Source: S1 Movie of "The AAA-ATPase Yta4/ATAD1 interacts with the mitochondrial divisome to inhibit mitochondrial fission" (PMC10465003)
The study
The authors use the fission yeast Schizosaccharomyces pombe to ask whether Yta4, a AAA-ATPase of the mitochondrial outer membrane (Msp1 in budding yeast, ATAD1 in humans), has a role in mitochondrial shape and dynamics. They compare wild-type cells, cells lacking the yta4 gene, and deleted cells given Yta4 back.

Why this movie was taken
It is the wild-type reference in a set of three movies, one per strain; no drug treatment is mentioned. Mitochondria are marked by Sdh2-mCherry, described by the paper as a mitochondrial matrix protein and tagged at its own locus; it is shown here in grey, so bright signal is mitochondria. There is a single small panel. Images were taken on a spinning-disk confocal microscope and, for the related figure, shown as maximum projections (stacks of 11 planes, 0.5 µm apart). One frame every 0.5 min, 21 frames, about 10 min, with a clock in the corner. No scale bar is visible.

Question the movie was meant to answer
How do mitochondria behave over time in a wild-type cell, and how often, if at all, do they divide or join?

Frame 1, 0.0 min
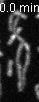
The mitochondria of this wild-type fission yeast cell form a mostly tubular network. Long tubules run roughly along the cell's presumed long axis, two of them separating around a gap and converging toward one end, while others form a loop at the opposite end. Sdh2, a succinate dehydrogenase subunit on the matrix side of the inner membrane, marks the organelle's interior, so the cell outline, outer membrane and division machinery are unseen.

In other fission yeast work, tubules are tethered to microtubules, which help to spread them along the cell. The dynamin-related GTPase Dnm1, recruited by outer-membrane factors including Fis1, cuts them, while Fzo1 and the OPA1-like Msp1 (not the budding yeast Msp1 related to Yta4) fuse outer and inner membranes. Yta4 and its relatives can extract tail-anchored proteins from the outer membrane, so Yta4 could plausibly influence this balance; this cell sets the normal baseline.

Near the middle, brighter short segments meet or cross thinner tubules. In a projection, this could be a true branch point or tubules stacked at different depths. A short rod lies apart from the network, either a separate mitochondrion or part of a neighbouring cell. One frame cannot show whether any free end came from division; later breaks or joins must persist to count.

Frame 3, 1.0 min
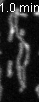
The network's middle region rearranges within half a minute, giving a candidate division; a fusion there is less certain. At the start, the bright short segment and the stub lay in line across the thin tubule, perhaps as one mitochondrion, and the upper loop's nearer arm already reached the crossing. By 0.5 min segment and stub have parted: the segment has swung into line with that arm, while the stub has become a compact body lying close beside the thin tubule. Both arrangements hold at 1.0 min, so the crossing was not a stable four-way branch.

Dnm1-driven scission between segment and stub could explain the parting, but the machinery is not visible, and two mitochondria that merely overlapped could also have slid apart. Signal already linked the arm to the crossing at 0.0 min without a clear gap, so arm and segment may have been one tubule throughout rather than newly joined by Fzo1 and Msp1. The segment's bright spot may be overlap rather than shared matrix, and the stub's rounding could be a tubule turning end-on.

Elsewhere, the long tubules still meet at both ends and draw closer, flexing without a clear break, and the isolated rod barely changes.

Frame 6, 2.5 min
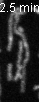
The inner tubule comes free of the outer one at both ends, giving the clearest candidate divisions so far. Through 1.5 min the two met at an upper junction and converged into a closed lower tip. By 2.0 min the inner tubule's upper end is a free tip beside its partner, and its lower end has pulled away and folded into a compact hook, which by 2.5 min is a short fork that just reaches the isolated rod. The outer tubule keeps the original lower tip. Dnm1 could have cut both junctions, but ends that only overlapped could also have separated as the inner tubule shifted, with microtubule or membrane tension doing the pulling. The two still touch or cross partway down, so the inner tubule may not be a separate mitochondrion.

The bright segment stays in line with the upper loop's arm as the arm extends along the cell, which strengthens the view that they are one mitochondrion. Its bright spot moves with the arm and dims, consistent with matrix mixing or shrinking overlap. The compact body touches the neighbouring tubule by 2.5 min but remains distinct: contact without evident fusion.

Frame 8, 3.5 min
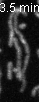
The inner tubule makes a new end-to-side contact, a possible first step toward fusion. Its free upper end is near the bend of the outer tubule at 3.0 min, then swings across to meet the flank of the upper loop's free arm at 3.5 min. Contact alone cannot show that Fzo1 and Msp1 have merged the membranes, and overlap at different depths would look similar.

At the other end, the inner tubule's side branch nearly bridges to the isolated rod at 3.0 min, then shifts along it while the rod stays distinct. This favours probing or passing contact over fusion. The compact body leaves the neighbouring tubule and elongates, so that contact was transient. The outer tubule kinks sharply and straightens within a minute without breaking, so bending alone did not sever it; moving microtubule attachments could be pulling on it.

The bright spot on the loop arm persists, weakening the earlier suggestion of matrix mixing. No new division is clear.

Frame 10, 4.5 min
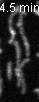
The outer tubule develops a candidate division site. It is smooth and continuous at 4.0 min, but by 4.5 min it bends sharply, with a thin, dim corner where its lower part swings toward the inner tubule. Dnm1 could be constricting or cutting it there, but it straightened intact after an earlier kink, so only lasting separation would count.

The compact body, still separate at 4.0 min, is no longer seen alone: the outer tubule's upper part has shifted to where it lay, and a brighter lump now sits on the tubule's flank. This may be docking or early fusion, or simply overlap in projection.

The loop arm bends at its bright spot, and its tip now barely touches the inner tubule's upper end. That end-to-side contact therefore looks loose and has not matured into clear fusion. The inner tubule's side branch withdraws from the rod by 4.0 min, supporting transient contact, and its lower end then extends beside the outer tubule, perhaps drawn along by microtubule attachments.

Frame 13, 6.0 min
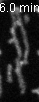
The loop arm and inner tubule now give the strongest fusion candidate so far. Their loose end-to-side contact becomes a continuous junction by 5.0 min and holds through 6.0 min while both tubules move, leaving the arm's former tip as a short side spur. Fzo1 and Msp1 probably merged the membranes there. The arm's bright spot also spreads and dims, which fits mixing of Sdh2-containing inner membrane, but loss of overlap would look similar.

Farther down, the inner tubule shows a waist just above the point where it meets the outer one, with signal a little over half that of the adjoining tubule from 5.0 through 6.0 min. Dnm1 could be constricting it there, but two tapering ends that overlap would look alike, and it has not parted.

The outer tubule's suspected division site is continuous again at 5.0 min, so the earlier dim corner was probably bending. It then folds tightly against the inner tubule by 6.0 min, while their lower parts draw together into one unresolved strand: bundling or overlap, not proof of fusion.

Near the upper end, a lobe touching the outer tubule at 5.0 min becomes a separate round body, although the clock hides its origin. A new bridge between the loop arm and the tubule's lump appears only at 6.0 min.

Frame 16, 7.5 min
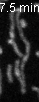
The inner tubule's waist gives way, the most persistent division candidate yet. At 6.5 min only a thin link, less than half as bright as the tubule, joins its upper part to the strand below; at 7.0 and 7.5 min an open gap separates it from a shorter lower piece. Thinning before parting fits Dnm1 constriction and scission, though two tapering ends that overlapped in the earlier bundle could also have drawn apart. The upper part's new end already lies against the outer tubule's flank at 6.5 min and stays there through 7.5 min, bridged by signal about half as bright as the tubules. The network may thus be exchanging one connection for another, if Fzo1 and Msp1 complete fusion.

The outer tubule's tight fold opens without breaking, again favouring bending. Near the upper end, the bridge resolves into two parallel tubules by 7.5 min, so it was probably overlap or brief contact. The round body meets this crossing at 7.0 min and still lies against the outer tubule at 7.5 min.

The loop arm's bright spot is distinct again, which weakens the matrix-mixing reading. The link beside the spur looks dim only next to brighter spots; it stays about as bright as ordinary tubule, so the arm's junction with the inner tubule appears to hold.

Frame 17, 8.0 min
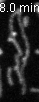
The inner tubule reverses the exchange proposed at 7.5 min. Its upper part leaves the outer tubule's flank and by 8.0 min meets the lower piece end to end, closing the gap that was open at 7.0 and 7.5 min with signal nearly as bright as the tubule itself. The contact with the outer tubule, which keeps only a small bright bump there, was therefore probably not completed fusion. Dnm1 may have cut the inner tubule and Fzo1 and Msp1 rejoined it. Alternatively, the two ends only touch or overlap, or a thin link persisted unseen. The division candidate therefore stands as a gap of about a minute, not a lasting separation.

The loop arm's bright spot becomes more compact and shifts to the arm's inner side. Local folding or a tubule turning end-on could concentrate Sdh2 signal this way. The link from arm to spur keeps ordinary tubule brightness, so it shows no sign of a break. The round body elongates slightly and leans against the outer tubule, still distinguishable from it, while the isolated rod stays separate.

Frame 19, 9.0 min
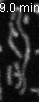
The inner tubule parts again at the same place. The link thins to about half brightness by 8.5 min and a wide, empty gap separates the ends at 9.0 min, strengthening the division candidate of 7.0 min. The meeting at 8.0 min may have been contact or overlap rather than completed fusion, or true fusion followed by a second Dnm1 cut; the movie cannot separate these. The lower piece now moves independently of the upper part: it lies beside the outer tubule as a distinct strand at 8.5 min, supporting bundling there, then curves and extends a side branch toward the isolated rod without joining it.

The loop arm and the inner tubule's upper part stay continuous. Their spur straightens into a smooth tubule by 9.0 min, leaving the bright spot as a short side knob; the junction has now outlasted several changes of shape, which favours Fzo1- and Msp1-dependent fusion. The round body, which lay against the outer tubule at 8.5 min, stands clear by 9.0 min, so that was contact without lasting fusion. Meanwhile, the arm shows a new narrow gap nearer the loop's top. Dnm1 may have cut there, but the gap appears only at 9.0 min, is still partly filled with signal, and must persist to count.

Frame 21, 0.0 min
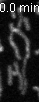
The outer tubule gains a new partner, giving a clear late fusion candidate. At 9.5 min the loop arm's bright knob meets its flank, with signal already continuous into its lower part, and at 10.0 min (the clock's leading digit is cropped) that lower part runs smoothly into the arm. Fzo1 and Msp1 may have fused the tubules, though tubules overlapping at different depths could also look this way. The outer tubule's upper part tapers toward the junction but remains linked to it by dim signal, about half tubule brightness in both frames, so a matching Dnm1 cut is possible but not shown; a three-way branch fits as well.

The gap in the arm near the loop's top is empty and wide in both frames, strengthening division there; the inner tubule also stays parted. The lower piece's side branch is partly bridged to the isolated rod at 9.5 min and continuous with it at 10.0 min, so earlier probing may have become fusion, but the movie ends before this can be tested. The round body elongates into a short rod, so it was probably a tubule seen partly end-on, and its upper end touches the outer tubule at 10.0 min.

Overall, this wild-type cell stays tubular while repeatedly remaking connections, with breaks and joins roughly offsetting each other.

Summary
The mitochondria of this wild-type fission yeast cell form a mostly tubular network that keeps changing its connections. In other work, Dnm1 cuts tubules, Fzo1 and Msp1 fuse the two membranes, and Mmb1 tethers tubules to microtubules, which spreads them along the cell without motor transport (PMC4457142) and keeps Dnm1 from assembling around them (PMC10112971). None of these is labelled here.

By 0.5 min a short segment leaves a crossing and lines up with the upper loop's arm, which it may already have touched. By 2.0 min the inner tubule comes free of the outer one at both its upper junction and their shared lower tip. The arm and inner tubule form a junction that is continuous from 5.0 min to the end. The inner tubule thins lower down from 5.0 min, opens a gap at 7.0 min, meets its lower piece at 8.0 min, then thins and is clearly parted again from 9.0 min. The arm breaks near the loop's top at 9.0 min, and the gap is empty from 9.5 min. From 9.5 min the outer tubule's lower part runs into the arm, while its upper part stays dimly linked. The network changes partners without collapsing into fragments or one fused mass.

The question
The movie answers partly. Wild-type mitochondria remain tubular, bend, slide and repeatedly appear to divide and join. I count roughly four or five candidates of each in 10 min, which is an uncertain tally. The best-supported divisions are at 2.0 min, 7.0 min (reclosing at 8.0 min, open again by 9.0 min) and 9.0 min; the best joins are from 5.0 min (arm to inner tubule) and 9.5 min (arm to outer tubule). In a projection, overlap can mimic fusion and sliding apart can mimic division. Matrix-side Sdh2 also cannot show whether the outer membrane was cut or merged. In the companion movies, the cell lacking Yta4 ends in more separate pieces (four to eight, depending on the brightness cut-off, against two or three here) and the cell given Yta4 back ends in two. One cell per strain gives no reliable rate and does not establish what Yta4 does.

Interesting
1. The inner tubule narrows for about two minutes, parts, meets and parts again at one place (5.0–9.0 min). This could be slow constriction with repeated cutting, transient fusion, or tapering ends in contact. The sequence is fairly clear; its cause is not. Photoactivating a matrix protein in one piece, with Dnm1 labelled, would test for content sharing and cutting.

2. The outer tubule bends sharply near 3.0, 4.5 and 6.0 min, then recovers intact. Bending alone is therefore probably insufficient for division; I am moderately confident. Imaging Dnm1 and microtubules together, then depolymerising microtubules, would show whether cuts occur where tubules have lost their microtubule and whether microtubules supply the bending force.

3. The inner tubule's side branch touches the isolated rod from about 2.5 to 3.5 min, withdraws by 4.0 min, and bridges to it only at the end (partly at 9.5 min, fully at 10.0 min). This may be repeated searching before fusion, or chance encounters. Confidence in fusion is low, and a cell-outline marker should first confirm that the rod lies in the same cell. Faster three-dimensional imaging and matrix photoactivation, with and without Fzo1, would then test it.

